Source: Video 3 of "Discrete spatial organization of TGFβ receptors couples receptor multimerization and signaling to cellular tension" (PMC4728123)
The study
The authors image fluorescently tagged TGFβ receptors in cultured cells to ask where they sit at the adherent cell surface, how this relates to integrin-based focal adhesions, and whether cellular tension affects it.

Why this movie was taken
It follows live ATDC5 cells (mouse chondroprogenitor line) treated with Y27632 (10 µM), a ROCK inhibitor used to lower actomyosin tension. It is the two-colour composite of Videos 1 and 2: TβRII-mEmerald (type II TGFβ receptor, shown green) and integrin α2-mCherry (focal adhesion marker, shown red); yellow means overlap. Colours are inferred from the tags, and the drug from the companion captions. Imaging is probably TIRF, which shows a thin layer at the adherent surface. Single panel, 91 frames; the companion videos cover 45 min, so about 30 s per frame. No clock is printed, and the frame at which drug was added is not stated. Scale bar 25 µm.

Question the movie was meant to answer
Does the distribution of TβRII relative to integrin α2 change when ROCK is inhibited, and if so where and when?

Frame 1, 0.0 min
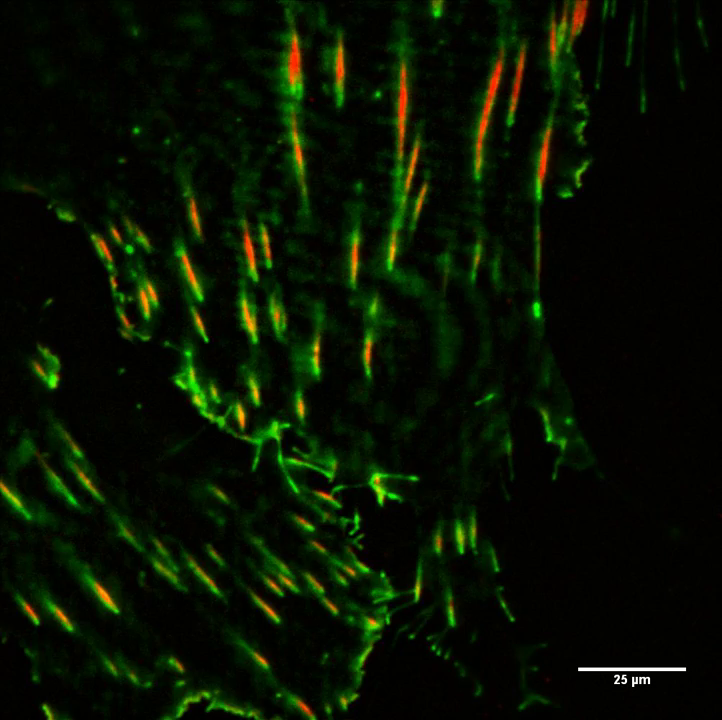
These ATDC5 chondroprogenitors grip their substrate through focal adhesions, where integrins such as α2β1 bind collagen outside the cell and connect through talin and vinculin to actin stress fibres. ROCK keeps myosin II active on those fibres, partly by inhibiting myosin phosphatase, and the resulting pull helps adhesions mature and persist. TβRII is the ligand-binding TGFβ receptor, which recruits and phosphorylates TβRI to start Smad signalling, so where it sits may affect which partners it meets. Y27632 should lower tension and test whether force maintains the receptor's position relative to integrin.

At this first frame the adhesions still look mature and loaded: integrin α2 forms long streaks, some over 20 µm, aligned in parallel within each cell, probably along the stress fibres. TβRII is organised around them rather than evenly spread, flanking the integrin-rich cores and extending past their ends, with most overlap in the smaller, thinner adhesions. The largest cores are dominated by integrin, suggesting that the receptor is partly excluded there, although relative channel brightness could exaggerate this. TβRII also marks ruffled cell margins and thin fibres, probably retraction fibres, where integrin is weak. Drug timing is unknown, so this is a starting state, not necessarily an untreated one.

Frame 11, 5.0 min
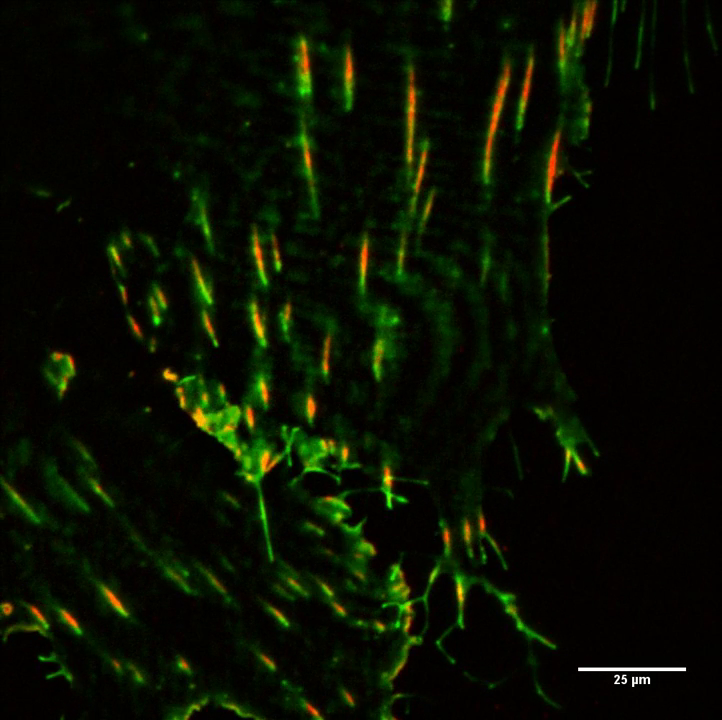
The cells are becoming more protrusive while their adhesions lose integrin and take in TβRII, which fits falling ROCK activity: less myosin pull on adhesions, leaving Rac- and Arp2/3-driven actin growth at the edge less opposed. Over the first 2.5 min the upper cell's ruffled edge only reshapes; from about 3.5 min it spreads into a broader sheet, a thin process lengthens from its tip, and branched processes extend from the neighbouring margin. Integrin α2 now joins TβRII in these ruffles, where little was seen at first. This overlap may mark new adhesions, but folded membrane near the substrate would also bring the two together without binding.

Adhesions keep their position and alignment, but their fates diverge. Short streaks in the upper cell's body and in the lower cell lose about half their integrin, and TβRII weakens there too. In the long upper adhesions integrin falls only by about a quarter, while TβRII fills in the cores it had flanked. In the two longest this begins while core integrin is still bright, so the receptor probably moves in rather than merely being unmasked. Bleaching may add to the integrin dimming but explains neither the gain at the edge nor the receptor's redistribution. Tension is probably only partly lost.

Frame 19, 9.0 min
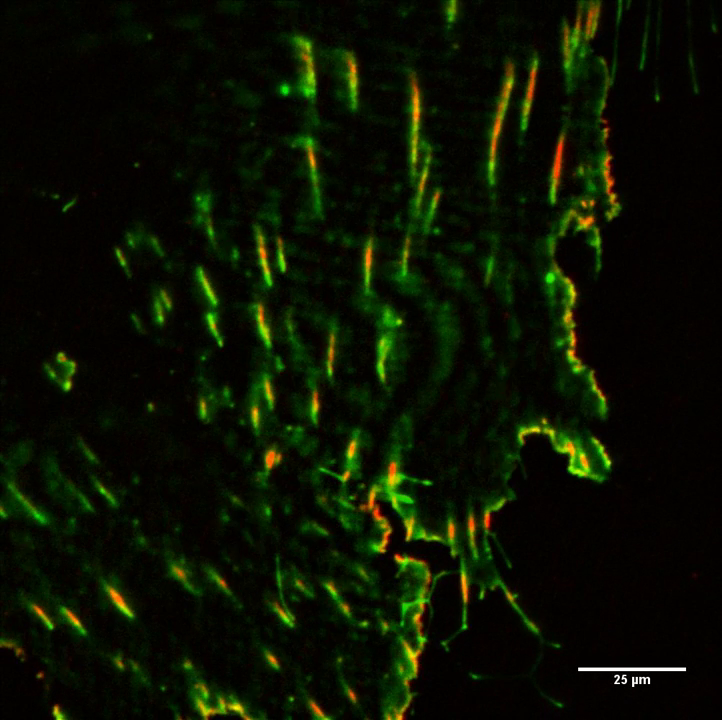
The cells are now spreading along most free margins, the response expected when ROCK-driven contraction falls and Rac-driven actin assembly at the edge meets less resistance. Upper-right, the cell's sheet widens from about 5.5 min. Its long concave side, probably held inward by tension between anchor points, fills with lamellipodium later, mostly after 7.5 min. Both cells also advance into the gap between them, leaving a narrow slit.

Integrin α2 concentrates in a thin rim at these advancing edges, with TβRII overlapping it or spread just behind. This continuous rim suggests integrin delivery to the leading edge or small nascent adhesions, more than chance folding.

The earlier ruffle between the cells largely vanishes by 6.5 min, perhaps because it retracted or the lower cell slid beneath it and lifted it from view.

Behind the edges, adhesions unload unequally. Short body adhesions now hold about a quarter of their starting integrin, and the lower cell shows roughly half its starting number of integrin streaks. The long upper adhesions stay in place and keep about 60%, while TβRII, now concentrated along their cores, is brighter than at the start. That opposite change argues against bleaching as the main cause.

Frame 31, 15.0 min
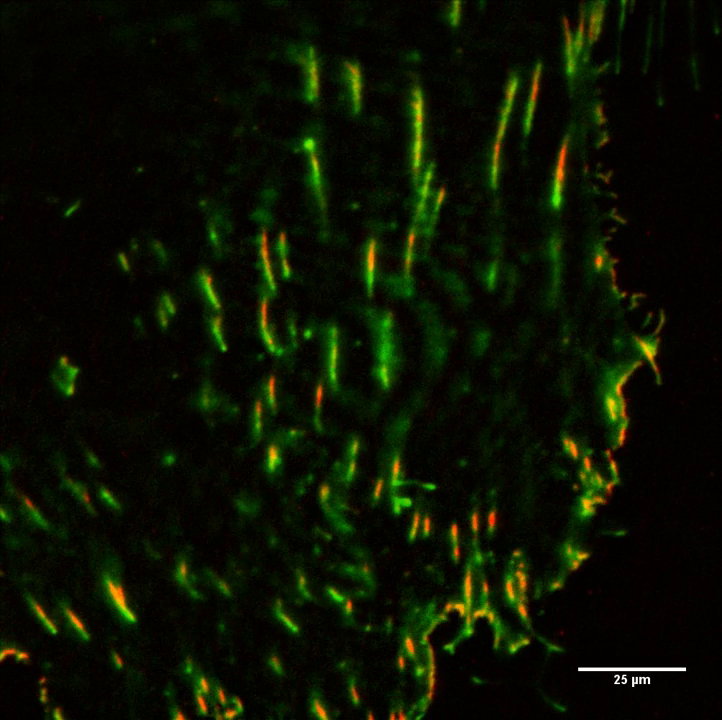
The upper cell is now spreading past its old anchor points, consistent with low contractility: weaker inward pull lets the concave margin between them give way to lamellipodium. That margin fills mostly after 12 min, about when the slit to the lower cell closes. Spreading is uneven; farther up the same side, the continuous rim breaks into short spikes, so protrusion there has probably stalled.

Small integrin-rich adhesions near the lower margin stay put while the edge passes them, as does a pair in the side lobe. This supports the earlier idea that some edge signal is true substrate-bound adhesion, not folded membrane.

Several long upper adhesions shorten by about 2 µm from their outer ends, and their integrin falls further, to a little over 40% of its starting level. TβRII within them holds roughly steady after its early entry, so overlap is now becoming more even mainly because integrin keeps leaving cores the receptor already occupies. The long adhesion nearest the free flank stays integrin-rich, as does a large one in the lower cell, so uniform bleaching explains this poorly.

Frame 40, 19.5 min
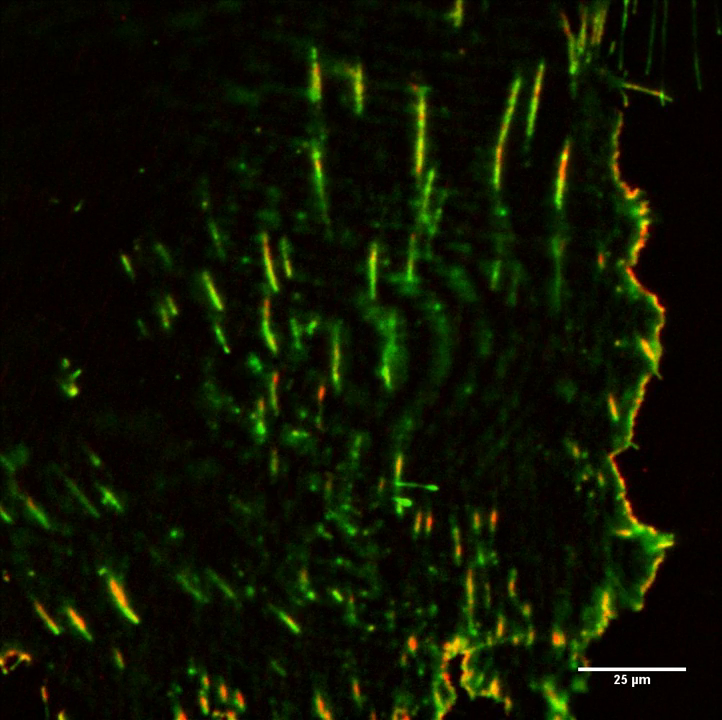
The upper cell now advances along almost its whole outer side, fitting a low-ROCK state in which myosin no longer restrains Rac-driven actin assembly. The stall I noted higher up was temporary: from about 16.5 min the spikes there give way to a continuous lamellipodium. The lower side spreads furthest, roughly 20 µm in places, and its lobes narrow the gap beside the lower cell.

Integrin α2 lines the outermost edge, with TβRII overlapping it and extending just behind, so the receptor accompanies new protrusion. Small adhesions stay put as the edge passes. Some persist, but a cluster left behind on the outer side dims to faint puncta by 18 min, probably disassembling without enough tension to mature.

In the cell body, several short adhesions toward the lower cell fade, and TβRII there becomes more punctate from about 18 min. These puncta could be adhesion remnants or endocytic vesicles. The long upper adhesions persist, many with balanced overlap, so adhesion loss remains selective.

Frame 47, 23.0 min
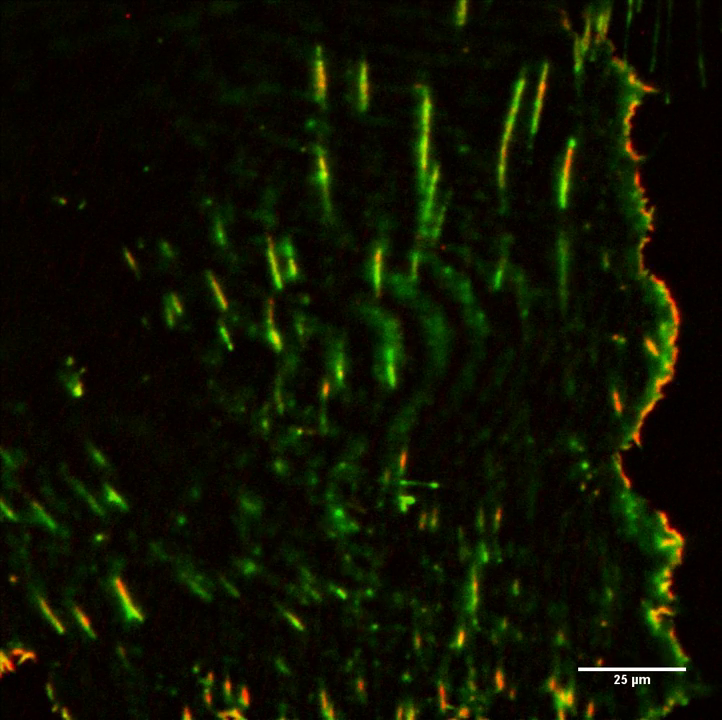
The upper cell is still spreading, but protrusion is now concentrated in its lower lobe, where low myosin pull probably lets actin assembly push the membrane over ground between old anchors. That concave flank fills by roughly 20 µm, mostly between 20.5 and 22 min, as the small gap along the lower margin closes; the edge then becomes jagged and folded. The notch above the lobe hardly advances, so some local restraint remains.

At the new margin the two markers overlap but differ in spread: integrin α2 stays in a thin, broken rim, while TβRII peaks within about half a micrometre of it and trails off gradually over several micrometres behind. The receptor thus probably occupies lamellipodial membrane without needing integrin-rich adhesions.

Behind the advance, several short adhesions fade, and one longer streak loses integrin while TβRII persists, consistent with integrin leaving first there. Long upper adhesions still hold. The TβRII puncta in the cell body become sparser, while its broad curved bands may reflect uneven membrane height rather than receptor clustering.

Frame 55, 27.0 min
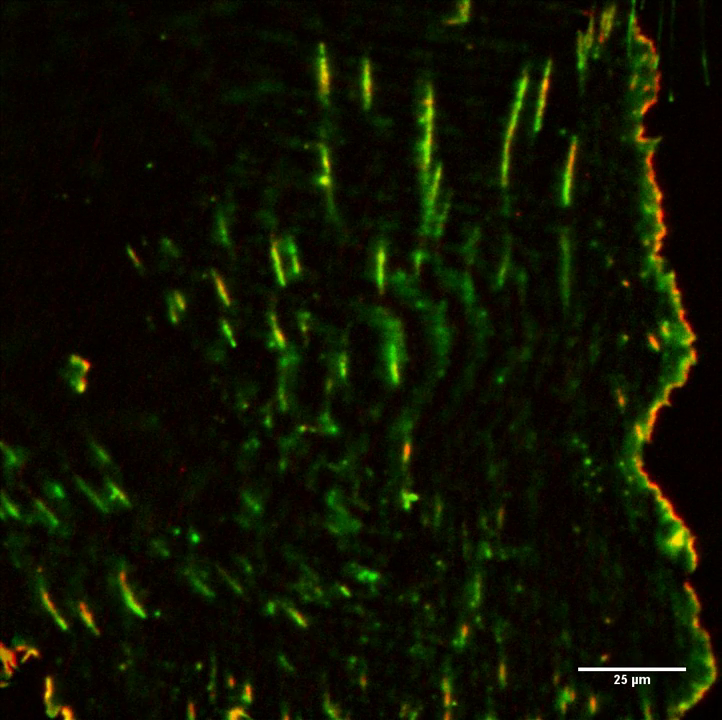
The upper cell's margin is becoming continuous while adhesions behind it turn over, as expected when low myosin pull lets actin-driven protrusion proceed but fails to sustain small adhesions. The restraint at the notch above the lower lobe now gives way: it barely moves until 25.5 min, then advances about 4 µm. The jagged edge below smooths and moves outward, apart from a short break in the rim, and the upper flank also gains several micrometres.

Integrin α2 still lines the outermost edge, with TβRII behind it. Both mark a bright patch in the lower lobe, probably a fold or ruffle.

Behind this front, a small adhesion pair in the body disappears and another streak dims. An integrin-rich adhesion that the side lobe overran also fades, so it proved transient. One large lower-cell adhesion keeps TβRII as its integrin core shrinks, again favouring integrin loss first. Because the rim stays integrin-bright, bleaching alone is unlikely to explain this. Long upper adhesions persist, perhaps through residual or ROCK-independent tension.

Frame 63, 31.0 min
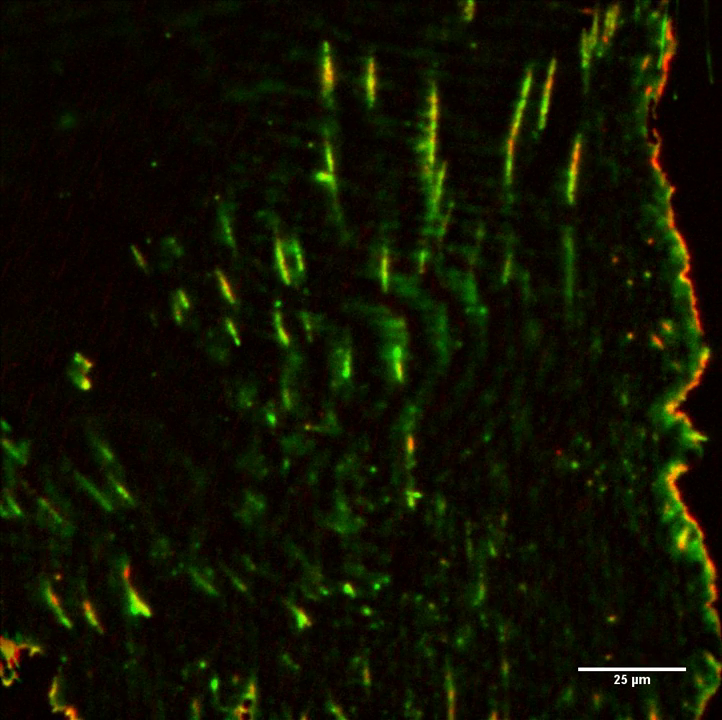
The notch above the upper cell's lower lobe is now being bridged by protrusion, as expected when low myosin pull stops holding this concave edge back. A fine spike crosses the edge at 28 min, and by 28.5 min the integrin-lined rim has broken there. At 29.5 min a faint TβRII patch appears ahead of the margin, separate from it, and by 30 min it is joined to the cell as a pointed process that reaches about 11 µm past the old margin and becomes bright for both markers, leaving a small inlet below. The detached patch suggests the sheet lifted out of the thin imaged layer and touched down further out; local rupture of edge attachments followed by a fast ruffle is also possible.

Elsewhere the flank gains only a few micrometres, keeping its narrow integrin rim with TβRII behind. A small integrin-rich adhesion inside the side lobe fades, while its paired neighbours persist.

In the lower cell, two adhesions broaden late into TβRII-rich wedges at one end, while the larger keeps integrin at the other. TβRII may therefore accumulate or spread there, not merely outlast integrin. Long upper adhesions still hold.

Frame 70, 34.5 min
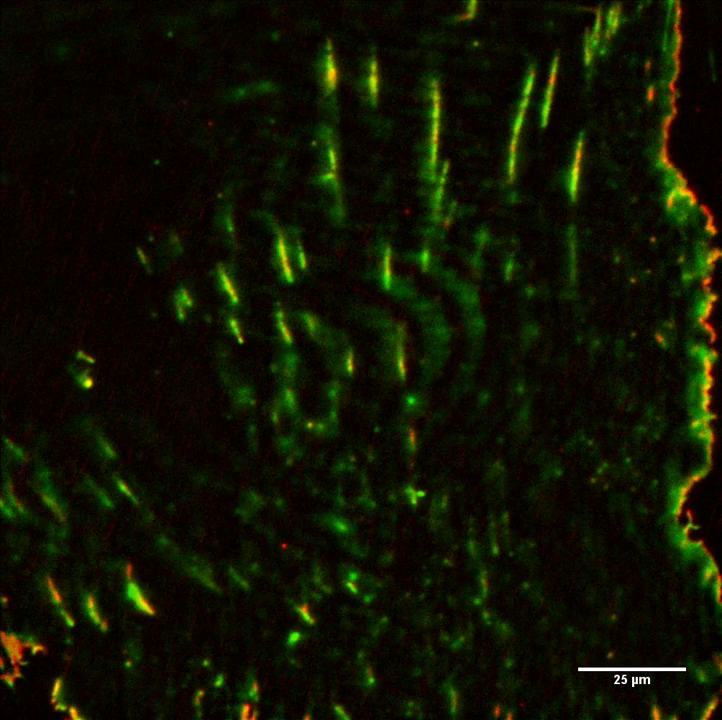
The upper cell completes its bridge across the notch, then protrudes higher up, as expected when low myosin pull no longer holds concave edges back. The pointed process broadens from 31.5 min and the notch is largely filled by 33 min, its margin now about 12 µm beyond where it stood before the rim broke. From 33 to 33.5 min the flank above jumps outward: integrin-lined spikes appear ahead of the old margin, then merge into a rim, leaving a loop bright for both markers behind. This resembles the earlier bridging, so lifting and touchdown further out remains plausible, though a fast ruffle could look similar.

Just below the filled notch the opposite happens: the rim frays at 32 min, and by 32.5 min the sheet has pulled back about 3 µm, leaving a branched thread bright for both markers, probably membrane still held by integrin attachments. The new edge is therefore poorly secured even while its neighbour advances.

TβRII again fills a band behind the integrin rim. An integrin-rich spot stays fixed as the highest flank passes it, probably a substrate adhesion. In the side lobe, one of the paired adhesions fades and the other dims.

Long upper adhesions persist at a nearly steady integrin level, with TβRII concentrated along them, so the fast early remodelling there has largely run its course. The broader curved TβRII bands still fit uneven membrane height better than receptor clustering.

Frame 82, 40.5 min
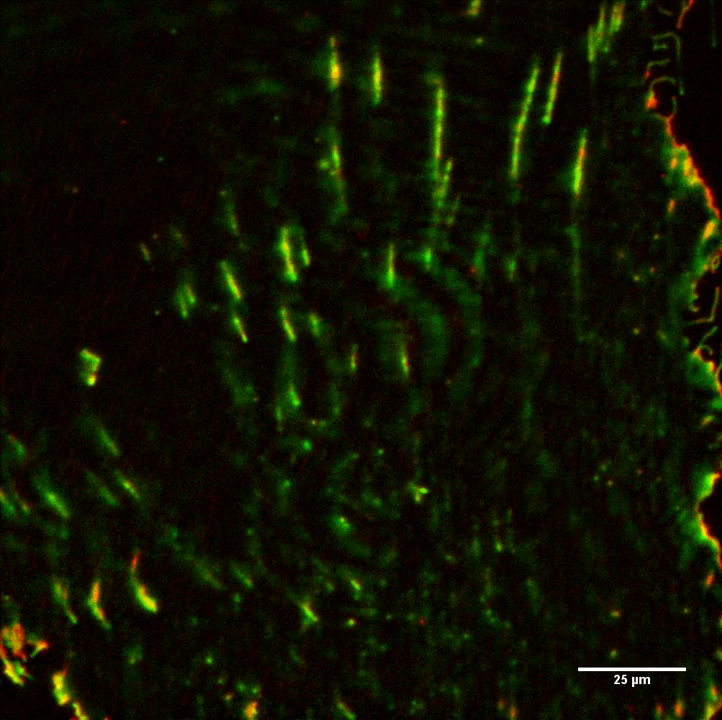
The upper cell's spreading is now interrupted by further loss of edge contact, showing that low myosin pull favours protrusion but does not secure the new margin. Along the highest flank, dark openings appear behind the rim at about 35.5 min; the rim is broken into branched threads by 36 to 36.5 min and the sheet withdraws by about 5 µm, stopping near the integrin-rich spot I took for an adhesion, which supports that reading.

Midway down, a dark opening appears behind the rim by 37 to 37.5 min and widens to nearly 20 µm long. The rim initially stays in place, then breaks into branched threads bright for both markers, probably retraction fibres or membrane remnants on integrin attachments. The sheet may have withdrawn or merely lifted from the imaged layer; either fits weak adhesion behind the rim better than renewed contraction.

Meanwhile the site below the old notch heals: the sheet spreads back over its thread by about 37 min, so such losses can be reversed. Elsewhere along the flank the edge still advances. TβRII borders the midway opening more broadly than integrin. Long upper adhesions barely change, while one short body adhesion fades.

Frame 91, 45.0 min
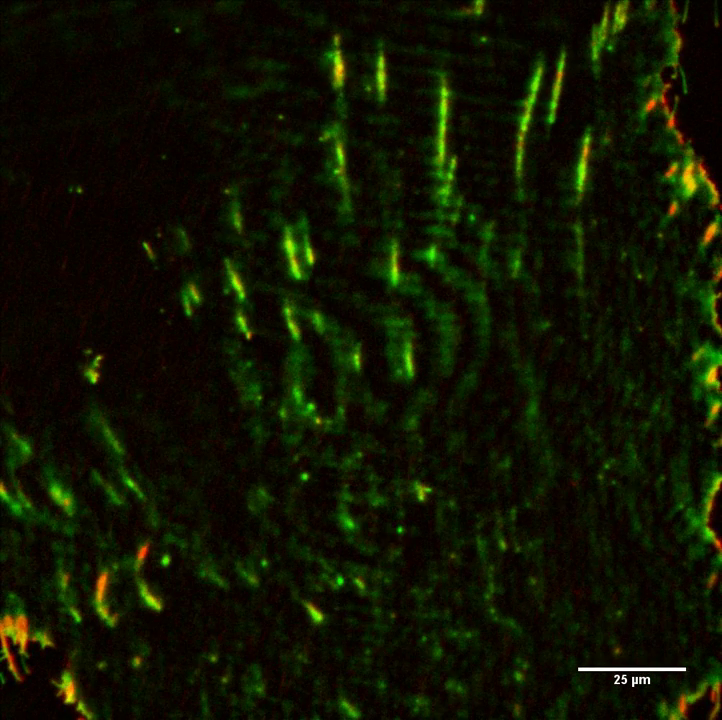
The upper cell recovers most of the edge contact it had lost, so the earlier openings were largely reversible and actin-driven protrusion still works with low myosin pull. The midway opening refills quickly, largely by 42 min, although its outer margin now lies at the limit of the field. The withdrawn highest flank returns between 41.5 and 44 min, spreading back towards its threads; the fixed integrin-rich spot stays put as the edge passes it again. Several integrin-rich streaks stand out behind the rim, probably young adhesions securing the sheet, with TβRII around them. Contact remains unstable: near the lower margin a new gap lined by both markers opens at 44 min, and a small opening reappears beside the fixed spot by 44.5 min.

In the lower cell, one adhesion divides into an integrin-rich end and a TβRII-rich end, and its neighbour polarises similarly. Integrin-first loss is therefore not a general rule. An isolated patch away from the other adhesions breaks into puncta after 43.5 min, but it has fragmented and regrown before, so this is probably turnover rather than final loss. Long upper adhesions still hold, with less than half their starting integrin but more TβRII than at first, so ROCK inhibition has probably remodelled adhesions selectively rather than dissolving them.

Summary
Adherent ATDC5 cells hold their substrate through integrin adhesions that myosin II loads via actin stress fibres, and ROCK sustains that pull. At 0 min, integrin α2 forms long, aligned cores with TβRII flanking them and extending past their ends. Adhesions change fastest early. By 5 min short adhesions in both cells lose about half their integrin, with TβRII weakening too, while TβRII fills in the cores of the long upper adhesions. Integrin in those long adhesions falls to about 60% by 9 min and 43% by 15 min, then levels off. From about 3.5 min the margins become protrusive, as expected when low contractility leaves actin assembly less opposed. Concave edges fill from 7.5 to 15 min, and the upper cell spreads along almost its whole outer side by 19.5 min, carrying an integrin rim with TβRII overlapping and behind. The notch is bridged between 28.5 and 33 min. Edge contact fails locally from 32.5 min, again from 35.5 min, and is mostly recovered by 44 min, so spreading is poorly secured. Long upper adhesions persist to 45 min, making the remodelling selective. ROCK inhibition is the likely driver; the companion captions place adhesion collapse within 15 min of adding drug, which suits addition near the start.

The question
Yes, the distribution changes, in three places. In the long upper adhesions, TβRII first dips inside the integrin cores, then peaks along them: its core-to-side ratio rises from about 1.0 to 1.5 by 5 min and stays high. The receptor enters early, then integrin drains away, so overlap grows. In short body and lower-cell adhesions, both markers fall by 15 min, integrin more than TβRII in the upper cell. At the spreading margin, integrin forms a rim with TβRII overlapping and trailing behind. Because TβRII rises in some adhesions and falls in others at the same times, bleaching or display scaling alone cannot explain this, though the amounts are not calibrated and true molecular mixing is unproven. With no visible pre-drug period or untreated control, and only one field, the movie cannot establish that ROCK inhibition caused these changes.

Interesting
1. TβRII enters the two longest integrin cores within about 4 min, before their peak integrin clearly falls. Lower tension may loosen the core enough to admit the receptor. The pattern is clear, the cause uncertain; loss of mEmerald quenching by mCherry is an alternative. Test with swapped fluorophores, FRAP of TβRII inside and beside cores, and blebbistatin.

2. Two lower-cell adhesions polarise into integrin-rich and TβRII-rich ends (about 27–45 min). Each adhesion may disassemble at one end and grow at the other, with the receptor favouring one. The pattern is clear, the mechanism uncertain. Test with tagged paxillin or zyxin, and FRAP at each end.

3. Long upper adhesions outlast many small ones for 45 min. They may carry residual or ROCK-independent tension (MRCK or MLCK), or be stabilised by matrix. In fibroblasts, 10 µM Y27632 likewise shrinks and dims adhesions without removing all of them (PMC12386929), though there small peripheral ones remain. Persistence is certain, the explanation speculative. Test with traction microscopy or a vinculin tension sensor, adding blebbistatin or MRCK inhibition, then Y27632 washout.

